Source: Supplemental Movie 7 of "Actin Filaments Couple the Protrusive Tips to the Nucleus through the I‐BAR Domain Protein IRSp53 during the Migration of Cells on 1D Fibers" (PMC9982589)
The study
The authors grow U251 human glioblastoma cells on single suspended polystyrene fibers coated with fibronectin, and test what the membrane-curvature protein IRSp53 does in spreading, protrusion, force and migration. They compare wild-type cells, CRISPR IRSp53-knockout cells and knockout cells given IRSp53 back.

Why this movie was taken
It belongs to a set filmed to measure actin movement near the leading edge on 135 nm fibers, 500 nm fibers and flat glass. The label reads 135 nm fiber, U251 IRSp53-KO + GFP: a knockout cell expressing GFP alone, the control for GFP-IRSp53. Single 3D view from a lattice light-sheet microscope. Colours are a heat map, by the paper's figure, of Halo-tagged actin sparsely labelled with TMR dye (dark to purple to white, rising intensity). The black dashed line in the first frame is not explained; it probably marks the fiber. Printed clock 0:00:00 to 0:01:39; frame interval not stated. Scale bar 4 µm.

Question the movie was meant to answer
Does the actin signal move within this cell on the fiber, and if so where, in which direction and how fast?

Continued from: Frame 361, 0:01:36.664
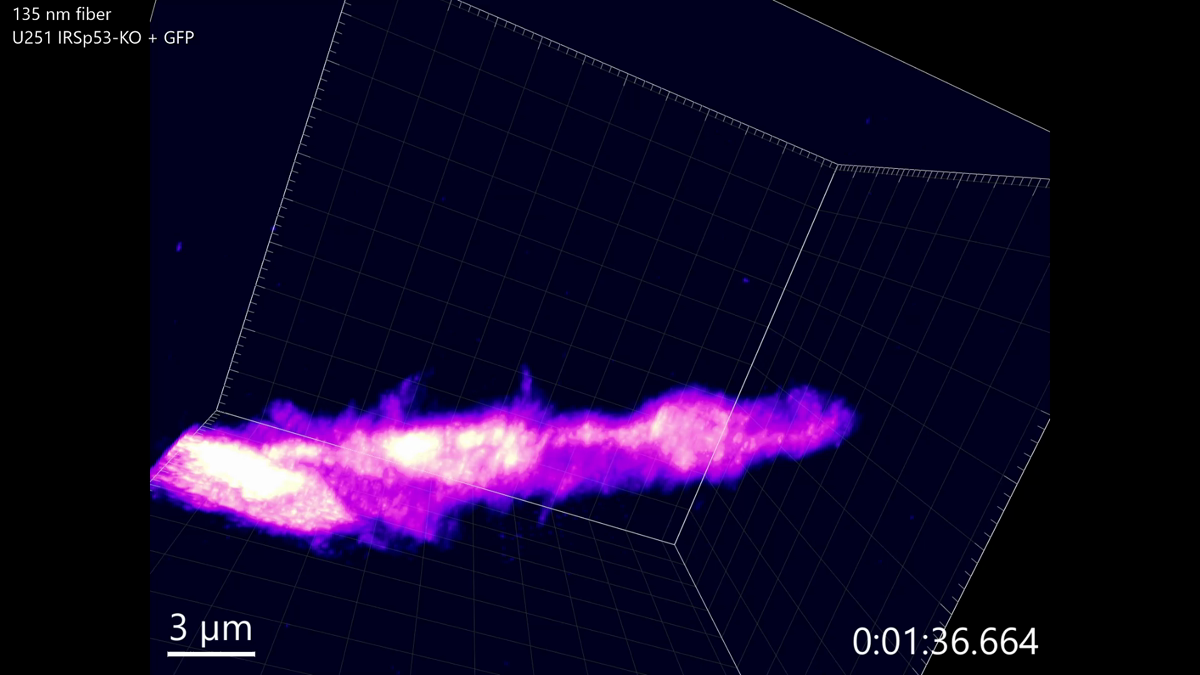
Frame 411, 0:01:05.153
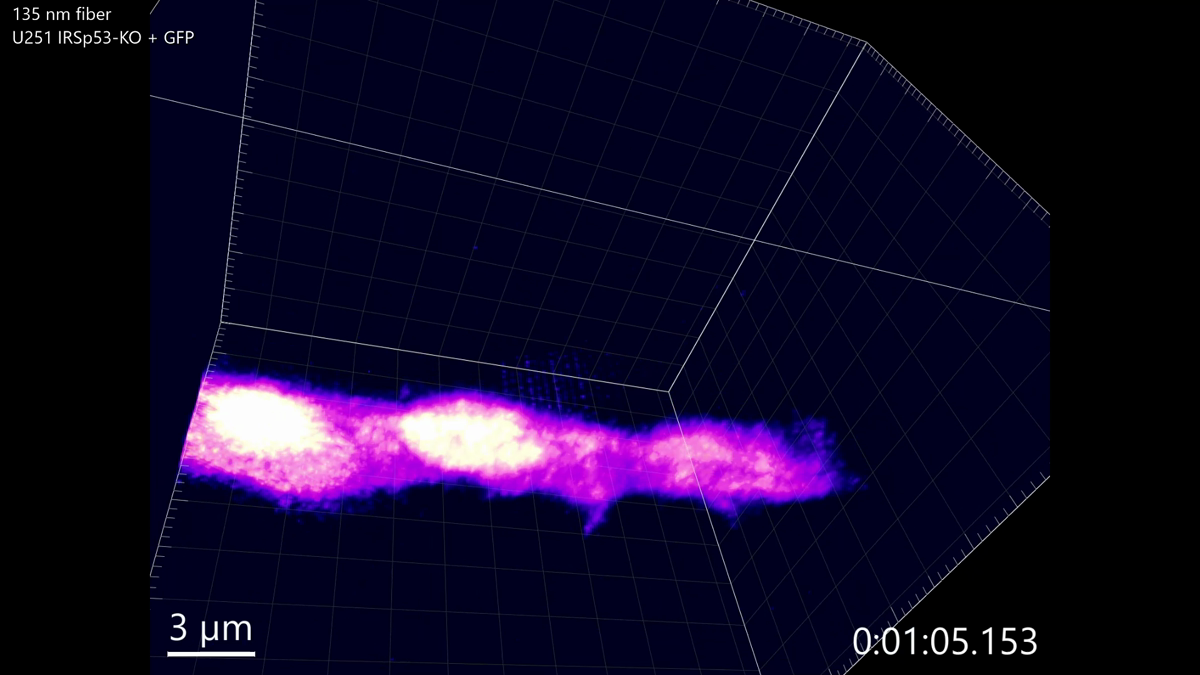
The knockout cell keeps remodelling its surface while its main actin accumulations stay nearly fixed along the fiber. The clock again runs backward. Read forward from 65 s, a spike with a broad base below the neck reaches roughly 1.5 µm by 72 s and thins to about 2 µm long by 76 s; it shrinks by 80 s, is a nub by 83 s and is gone by 90 s. Spikes beside the axial band are small at 90 s but about 1 µm or longer by 97 s, suggesting growth near 100 nm/s, plausible for actin polymerization in filopodia without IRSp53.

The axial band dims after about 83 s, yet stays about 7 µm from the basal mass, closing by no more than about 1 µm late on. Disassembly or redistribution therefore fits better than fast bulk flow. The distal swelling shows no sustained approach toward the basal mass in this turning view, which fits reshaping in place. The slow texture drift within the swelling cannot be checked here, because the view turns.

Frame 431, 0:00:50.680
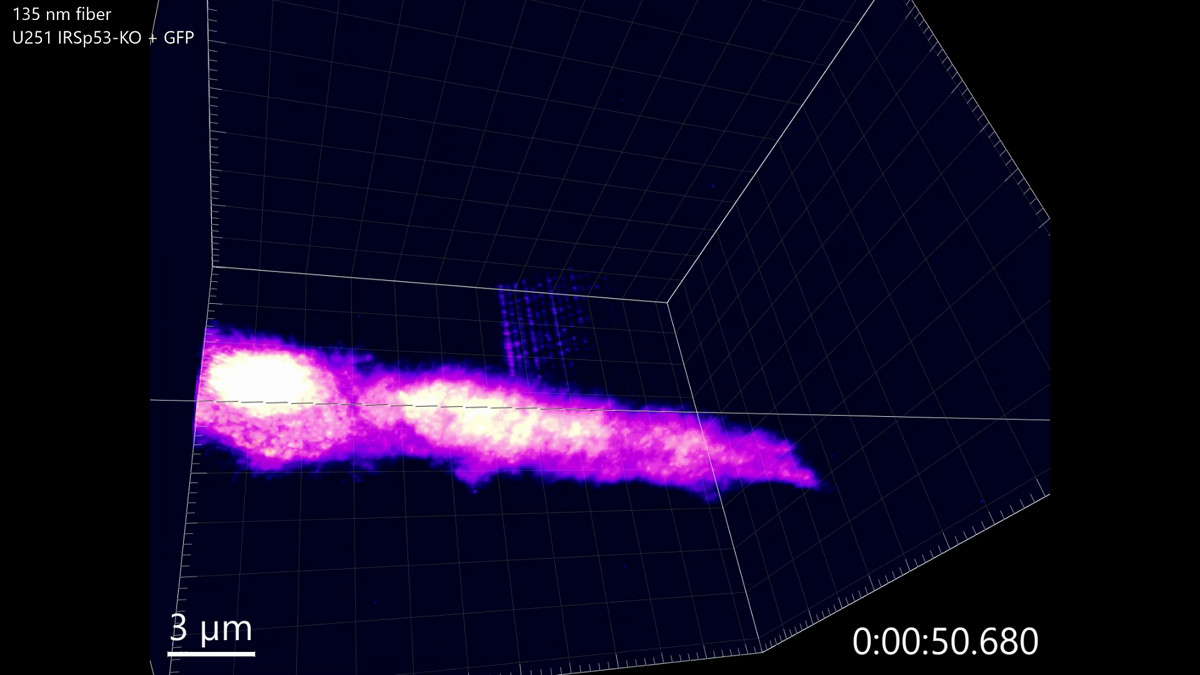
The knockout cell extends its front and swaps one side spike for another while its axial actin contracts into a shorter accumulation. The clock still runs backward. Read forward from 51 s, a single tapered tip gains an upper lobe by 54 s, and the front broadens and advances roughly 0.5-1 µm by 65 s. Assembly at the tip probably drives this, though the turning view contributes.

A spike beneath the axial band is hooked at 54 s, then shrinks and is gone by 62 s. A separate nub about 4 µm nearer the tip grows from roughly 0.4 to 1.3 µm by 65 s. That is over 200 nm/s, fast for filopodial polymerization, so swinging into view may help. Such rapid turnover suggests weakly stabilized protrusions.

The band's rear and its spacing from the basal mass hold while its front dims, mainly after 58 s, and its core brightens. Local gathering or front disassembly fits better than bulk sliding.

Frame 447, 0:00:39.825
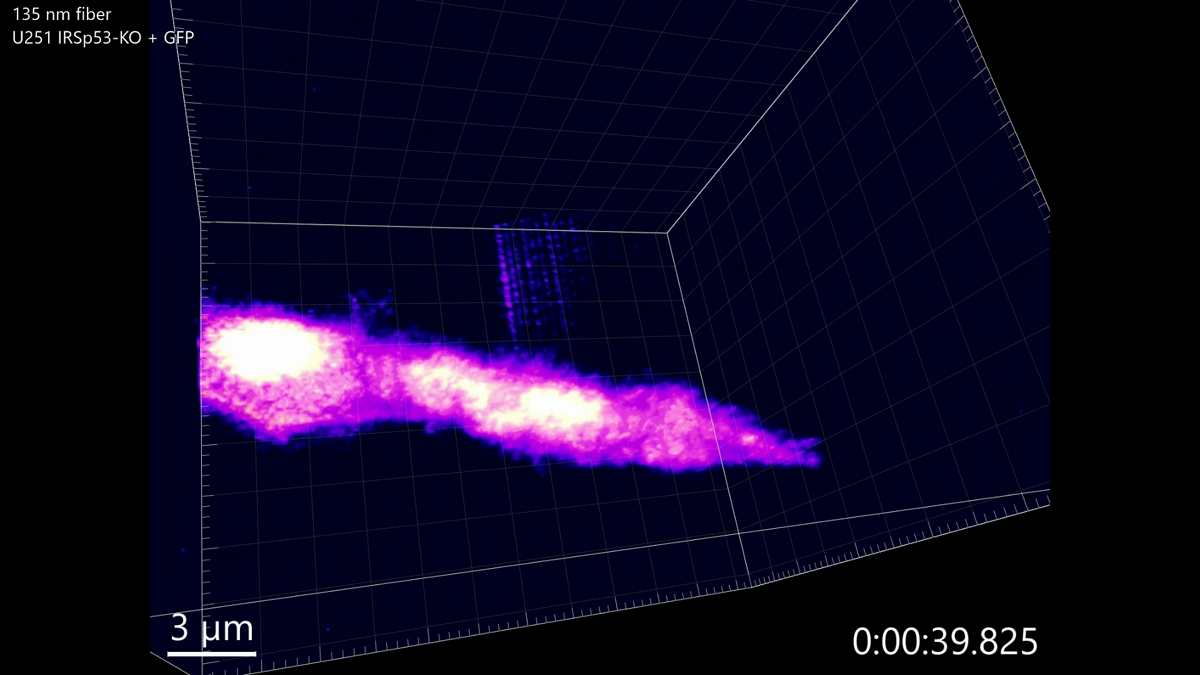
The knockout cell's axial actin shifts its balance rearward while its accumulations stay in place. The clock still runs backward. Read forward from 40 s, a brighter front patch and a dimmer rear patch are joined but distinct, and by about 47 s they merge into one band. By 51 s the rear is brightest and the front has dimmed. The brightest point thus swaps between two stationary patches about 2.5-3 µm apart, with the rear edge and basal mass barely moving, so this change has no transport speed. Disassembly in front with gathering behind, or cytoplasmic redistribution, fits better than retrograde flow.

The distal bulge flattens and the forked tip becomes a single taper with little length change, so the early retraction was over by 40 s. A forked spike where the protrusion meets the body shrinks from about 1 µm and is gone by 51 s, as a nub grows beneath the band. Short-lived side protrusions without IRSp53 fit, though the tilting view may contribute.

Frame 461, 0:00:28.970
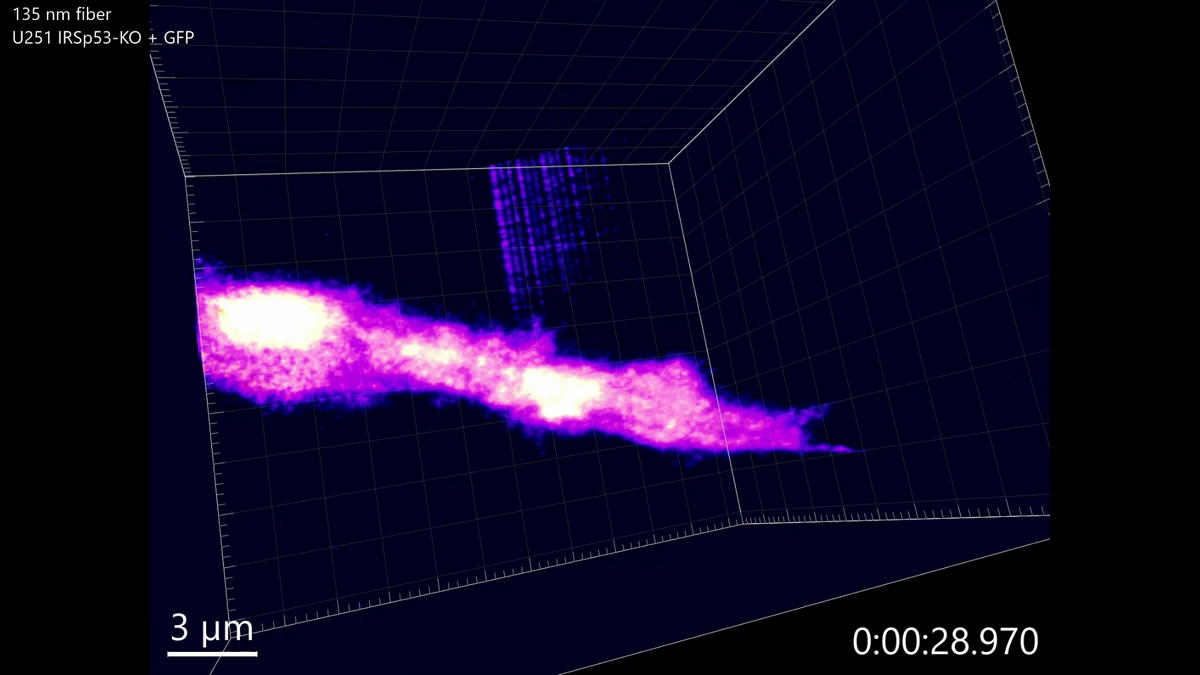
The knockout cell's fine tip protrusions pull in while actin builds up behind its stationary axial patch. The clock still runs backward. Read forward from 29 s, a forked front ends in a thin extension that shortens by about 1.4 µm, mostly before 36 s, while the thicker front barely moves. The early retraction was thus largely over by 36 s, and much of its later part was loss of a thin process. Actin disassembly at its tip or failed adhesion could explain this.

The axial patch keeps its distance from the basal mass as the dimmer region behind it brightens and the swelling ahead dims and loses its shoulder. Local assembly or cytoplasmic redistribution fits better than bulk sliding, though slow filament flow could be hidden.

A broad projection beside the patch shrinks while a forked spike near the body grows to about 1 µm by 36 s, near 140 nm/s, plausible for IRSp53-independent polymerization, though the turning view may contribute.

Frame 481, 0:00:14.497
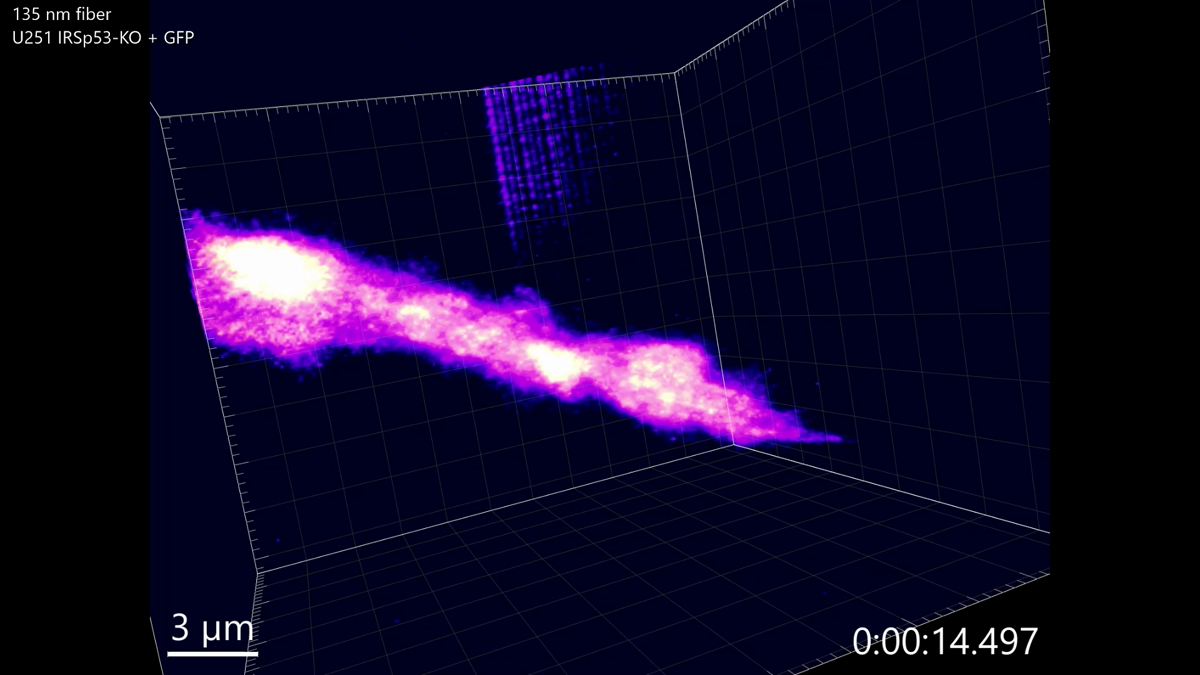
The knockout cell's actin shifts its weight between fixed sites: read forward from 14 s, since the clock still runs backward, the distal swelling loses its bright grains while the bright area of the axial patch behind it roughly doubles by 29 s. The swelling, patch and basal mass keep their spacing to within about 0.3 µm over 14 s, so any net sliding of these accumulations averaged less than about 20 nm/s. Local assembly and disassembly, or actin-rich cytoplasm passing along the protrusion, fits better than bulk flow, though slower filament flow could be hidden.

The thin tip process lengthens by about 0.6 µm by 18–22 s and falls back by 25 s as the tapered front becomes blunter and a second prong emerges. Brief polymerization without lasting adhesion could explain this, although the view is turning.

The projection beside the patch is a rounded bump at 14 s and becomes more pointed by 25 s, so an existing bump was remodelled into a spike.

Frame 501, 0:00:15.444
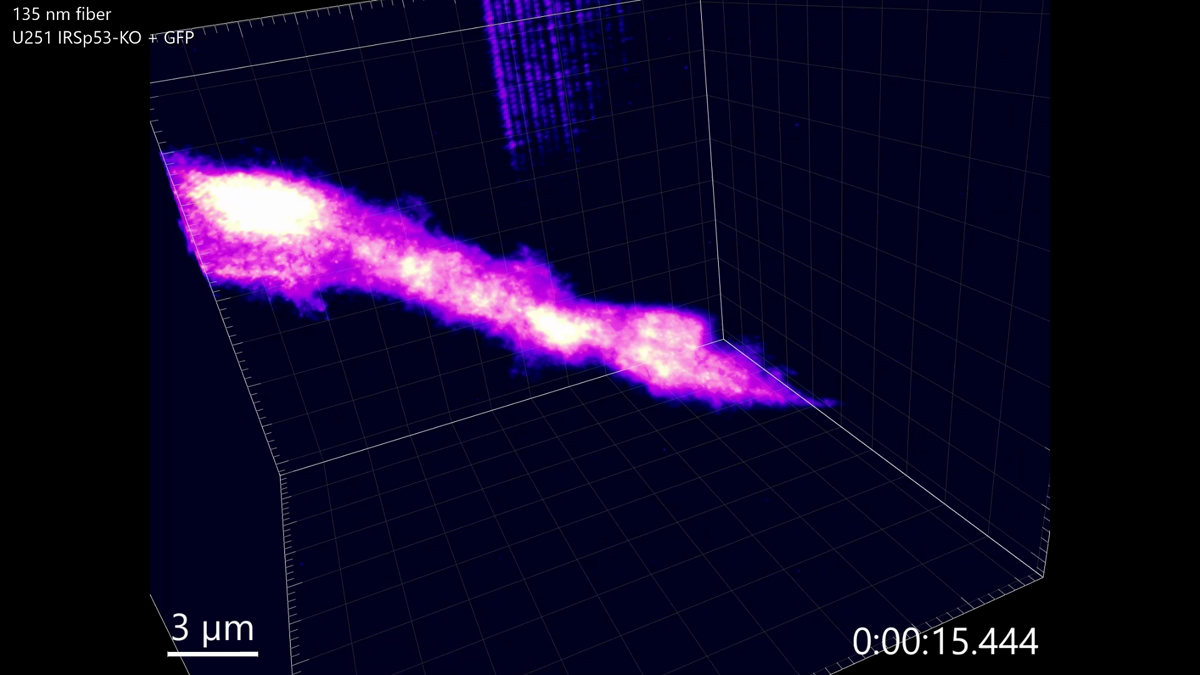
The knockout cell sends a thin process out along the fiber while its actin redistributes between fixed sites. The clock turns forward near 7 s, so biological time runs from 7 to 15 s. At 7 s the front is blunt and forked; by 14-15 s it tapers to a fine point, with the tip about 0.8-1 µm farther from the distal swelling. That is roughly 120 nm/s, plausible for polymerization without IRSp53. The longer tip appears both before and after the clock reverses, from different angles, so rotation alone is an unlikely cause.

Meanwhile the distal swelling and a middle patch dim as the patch beside the neck brightens, yet the axial patches keep their spacing. Local turnover or actin-rich cytoplasm moving between sites fits better than bulk retrograde flow, though slow filament flow could be hidden.

The two-pronged spike beneath the basal body, probably one of the pair noted at 5 s, shortens from about 1.3 to 0.7-0.9 µm, mostly after 11 s. Withdrawal or depolymerization fits, although the turning view may exaggerate it.

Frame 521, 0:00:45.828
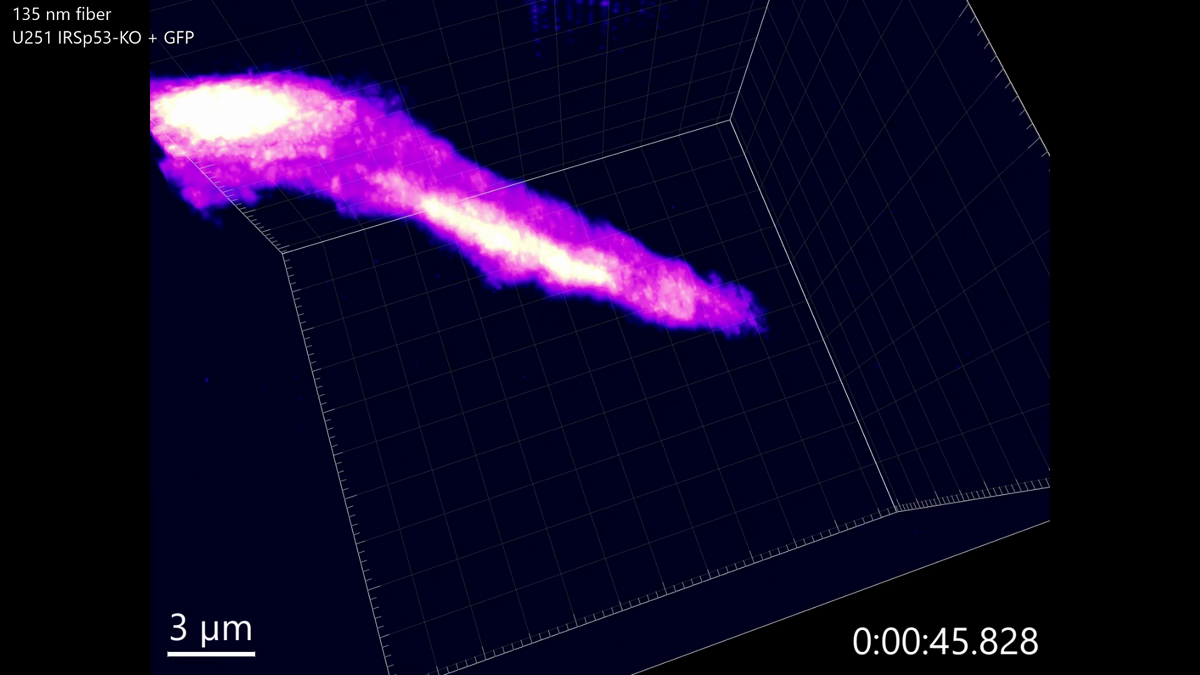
The knockout cell withdraws its front while axial actin gathers into a continuous band. The tip holds its distance from the accumulations behind it until about 23 s, then loses about 2 µm by 38 s, near 130 nm/s, as the thin process disappears and leaves a blunt, ragged tip. Only about 0.4 µm more is lost relative to the patch by 46 s, while the view is turning and when other angles show the tip at rest, so the retraction is essentially over by about 38 s. The swelling keeps its spacing from the patch behind it and the patch does not approach the basal mass, so uniform foreshortening cannot explain the withdrawal. Myosin II pull on weakly adhered membrane or disassembly at the tip could drive it.

The dimmer actin behind the patch brightens, mostly after 30 s, and by 46 s the two form a slender band about 7 µm long while the swelling dims. The stationary front of this band argues against bulk inward sliding. The band lies along one flank, possibly as filaments bundled beside the fiber, though the turning view could reveal an existing asymmetry.

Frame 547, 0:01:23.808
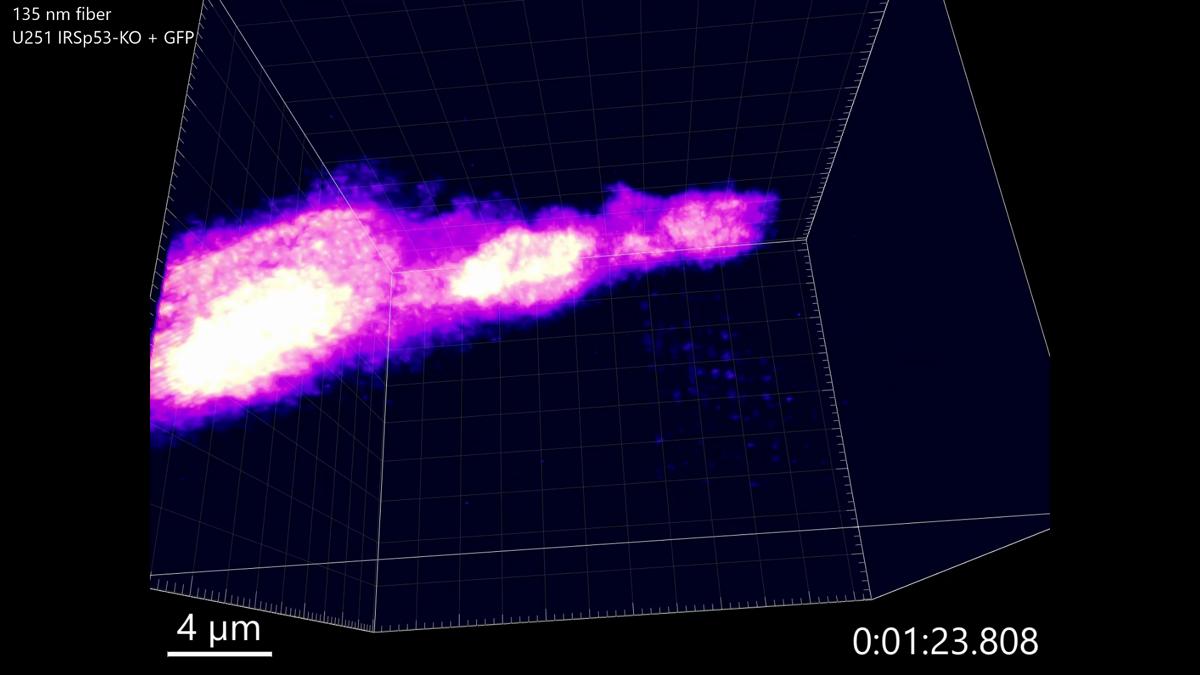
The knockout cell's axial actin gathers into a shorter accumulation, then stays in place as the front remodels. The band shortens from about 7 to 5 µm by 53-61 s by losing its front, while the distal swelling stays roughly 3 µm behind the tip. From 61 to 84 s the band keeps its distance from the swelling to within about 0.7 µm and its core later shrinks. This again suggests disassembly or cytoplasmic redistribution over sustained bulk flow, though slow filament flow could be hidden. The band looks broad by 61 s, weakening my suggestion of a slender bundle along one flank.

A spike at the neck is visible by 69 s, reaches about 2 µm by 76 s and is only a bump by 84 s. The same rise and fall appeared from another angle, supporting a real, short-lived protrusion formed without IRSp53. The tip briefly tapers, then blunts, without lasting advance.

The basal mass looks thin, then broad, as the view turns, so the body is probably flattened rather than gaining actin.

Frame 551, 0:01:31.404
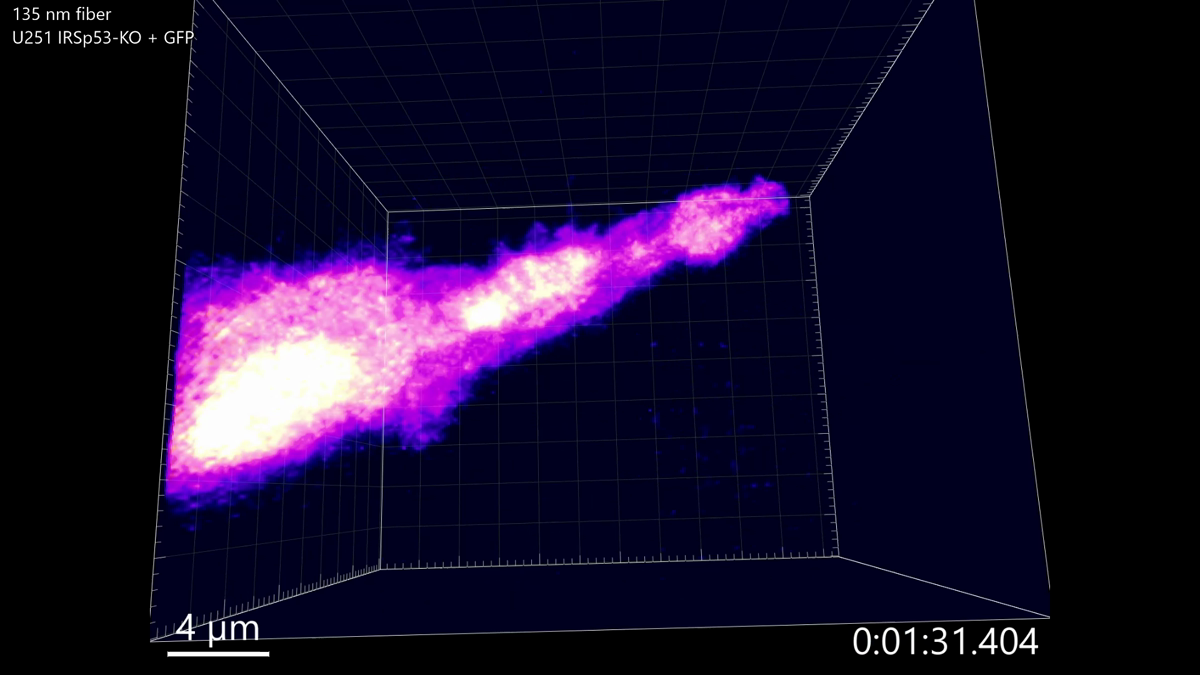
The knockout cell's axial actin loses intensity in place while the accumulations hold their stations along the fiber. Over these 7.6 s the spacing from distal swelling to axial band and from band to basal mass changes by less than about 0.5 µm, too little to interpret while the view tilts, so no sustained inward sliding is evident. The band's bright core breaks up, leaving a compact spot about 1.5 µm long at its rear and a dimmer stretch ahead. The basal mass stays bright, so dimming from the new angle alone is less likely. Net disassembly, or actin-rich cytoplasm leaving the band, fits better than rearward transport, though slow filament flow could be hidden.

The front tapers from a blunt end into a small nub, with at most about 0.5 µm of advance, and the neck bump is no longer distinct. A broad flap, about 2 µm long, now shows where the body narrows; it could be a new lamellipodium-like protrusion, but the tilt may simply expose an existing edge of the flattened body.

